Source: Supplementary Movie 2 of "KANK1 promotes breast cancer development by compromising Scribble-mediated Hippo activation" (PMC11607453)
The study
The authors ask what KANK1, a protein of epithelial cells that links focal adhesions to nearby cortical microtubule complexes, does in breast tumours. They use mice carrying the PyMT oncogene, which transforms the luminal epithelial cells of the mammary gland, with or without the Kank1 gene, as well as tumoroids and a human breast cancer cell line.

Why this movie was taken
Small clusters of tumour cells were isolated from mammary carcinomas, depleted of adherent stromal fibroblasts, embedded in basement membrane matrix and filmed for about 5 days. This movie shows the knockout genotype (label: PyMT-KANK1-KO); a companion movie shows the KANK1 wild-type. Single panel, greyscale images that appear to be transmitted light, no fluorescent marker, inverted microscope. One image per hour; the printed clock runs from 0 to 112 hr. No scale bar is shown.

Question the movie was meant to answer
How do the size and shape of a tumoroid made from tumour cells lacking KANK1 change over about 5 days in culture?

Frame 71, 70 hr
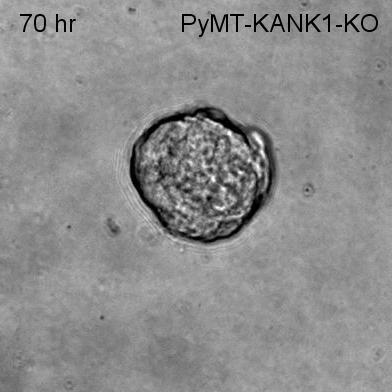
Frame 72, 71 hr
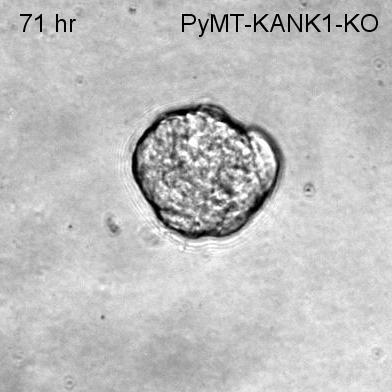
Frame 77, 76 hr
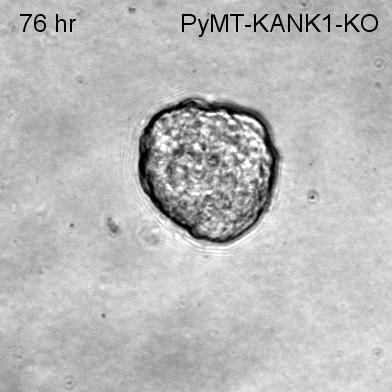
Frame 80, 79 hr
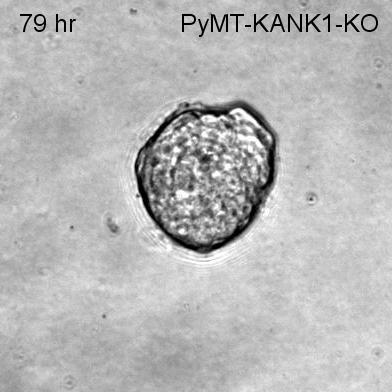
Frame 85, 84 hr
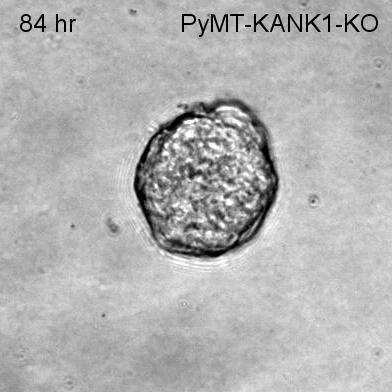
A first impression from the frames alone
The core keeps its own smooth, sharp border beneath the caps, suggesting two tissue compartments. Seen: at 70-71, 79-84 and 105 hr the caps rise outside a continuous curved inner line that follows the round contour of the core. The core itself is dented little. Thin double contours also line other parts of the rim at 84-105 hr. Inference: an outer, mobile, low-adhesion or flattened population may move over a more cohesive core, as in cell sorting, perhaps with basement membrane or keratin-14-positive cells at the interface. The notes mention an outer layer late; the same sharp interface is already visible at 70 hr.

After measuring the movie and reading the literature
Inner line under tumoroid bulges is patchy
In this one mouse breast-tumour cell cluster a dark inner line lay under the peak of a bulge in only 14 of 33 frames with a bulge, and was as common without bulges, so it does not show two separate tissues; focus and overlapping cells are a likelier but unproven cause.

The first reader saw a core with its own smooth, sharp border beneath mobile caps and suggested two tissue compartments. The tests that would settle this, a z-stack or a cell-type stain at the cap stages, do not exist for this movie. What follows concerns one knockout tumoroid and one wild-type.

The caps are real, and dark inner lines can be seen under some of them, best at frames 71-72, 81 and 103-106. Near the rim such lines are more common than deeper inside: 17% of arcs against 5% expected. But the border is not continuous. The upper-right rim bulges in 33 of 54 frames; a line lies at the peak in 14 of 33 and spans the peak and both neighbours in 8 of 33. A line is present somewhere in that sector in 18 of 21 frames without such a bulge. Most lines last 1-4 hours at one angle.

The lines belong more to a place than to the caps. On the rest of the rim, a bulge has a line at its peak in 3 of 45 frames. Part of that contrast is detection: added synthetic lines of middle strength were found in 100 of 144 arcs upper right but 83 of 234 elsewhere; strong ones in 136 of 144 and 187 of 234. The upper-right rim is also more blurred and brighter, with weaker fringes.

Some results speak against a purely optical cause. At a fixed angle the line rises only slightly with blur in the knockout (r = 0.14), and brightness does not predict it; in the wild-type, brightness points the other way. In the knockout, high upper-right bulges carry lines somewhat more often than flat rim, 49% against 37%. So I call it overlapping edges of one lumpy surface, shaped by focus, at about 60%. A real local fold, cleft or sliding group of similar cells is the main rival.

The wild-type PyMT tumoroid has similar lines (14% of arcs), so KANK1 loss is not needed.

The paper uses these movies only for area. Fig. 3 shows Nidogen at the outer edge and no inner membrane, and its E-cadherin projection shows no obvious shell. Supplementary Figs 5 and 13 show no tumoroid layers. The nearest paper opened reports a luminal centre with a keratin-14 layer in about 30% of MMTV-PyMT organoids in this kind of matrix, so a true two-compartment tumoroid would not be new. What is left as new is only a patchy line of unknown identity. Interest is low.

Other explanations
1. Local real group of similar cells lifting or sliding, or a cleft between cell groups (about 27%). For: sharp notch and line at frames 71-72, 81 and 106; lobes with inner edges in WT. Against: line at the peak in only 14 of 33 bulge frames; in WT line strength falls with bulge height (r = -0.62). Sliding is untestable: interior texture barely matches between hourly frames (NCC 0.20-0.44).
2. Luminal core with a keratin-14 basal-like outer layer (about 10%). For: about 30% of MMTV-PyMT organoids in BME have this. Against: that layer surrounds the core, here the line is in one sector; K14-high cells in BME lacked detectable protrusions; the source calls the cells CK8-positive and vimentin-negative. No K14 stain here.
3. Fibroblasts or basement membrane at the interface (about 3%). For: Nidogen is thick at one corner of the KO tumoroid; SMA and vimentin cells line tumour nests in vivo. Against: Nidogen is at the outer edge, not inside, in the one section shown.

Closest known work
PMC11161601 (opened), nearest: MMTV-PyMT organoids in basement membrane extract; about 70% only luminal, about 30% a luminal centre surrounded by a keratin-14-high layer at the matrix. Same: oncogene, organoid, matrix, two compartments. Differs: stained, KANK1 not altered, layer surrounds the core, no transient caps. Left as new: only a patchy line in one sector under some caps, without identity.
PMC8564056 (passages opened): MCF-10A spheroids with a jammed core and more fluid periphery, no discrete structural boundary. Same: slow core, mobile rim. Differs: non-malignant line, nuclei tracked.
PMC12442610 (not opened): RAB5A fluidises breast carcinoma spheroids; more distant.
Searches match titles and abstracts only; no exact report found.

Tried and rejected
Smooth core fit across each cap: the window could include the rim and the outline was too irregular; replaced by a check. Rotational texture matching: too little match between hours to test rotation or sliding. Fixed oblique illumination as sole cause: not supported, because brightness fails over time and in WT. Strong sector claim: narrowed after the synthetic-line control. WT fringe measure: unusable (NaN). Cell identity: not testable without stain. Need for KANK1 loss: not supported, one WT tumoroid has similar lines.

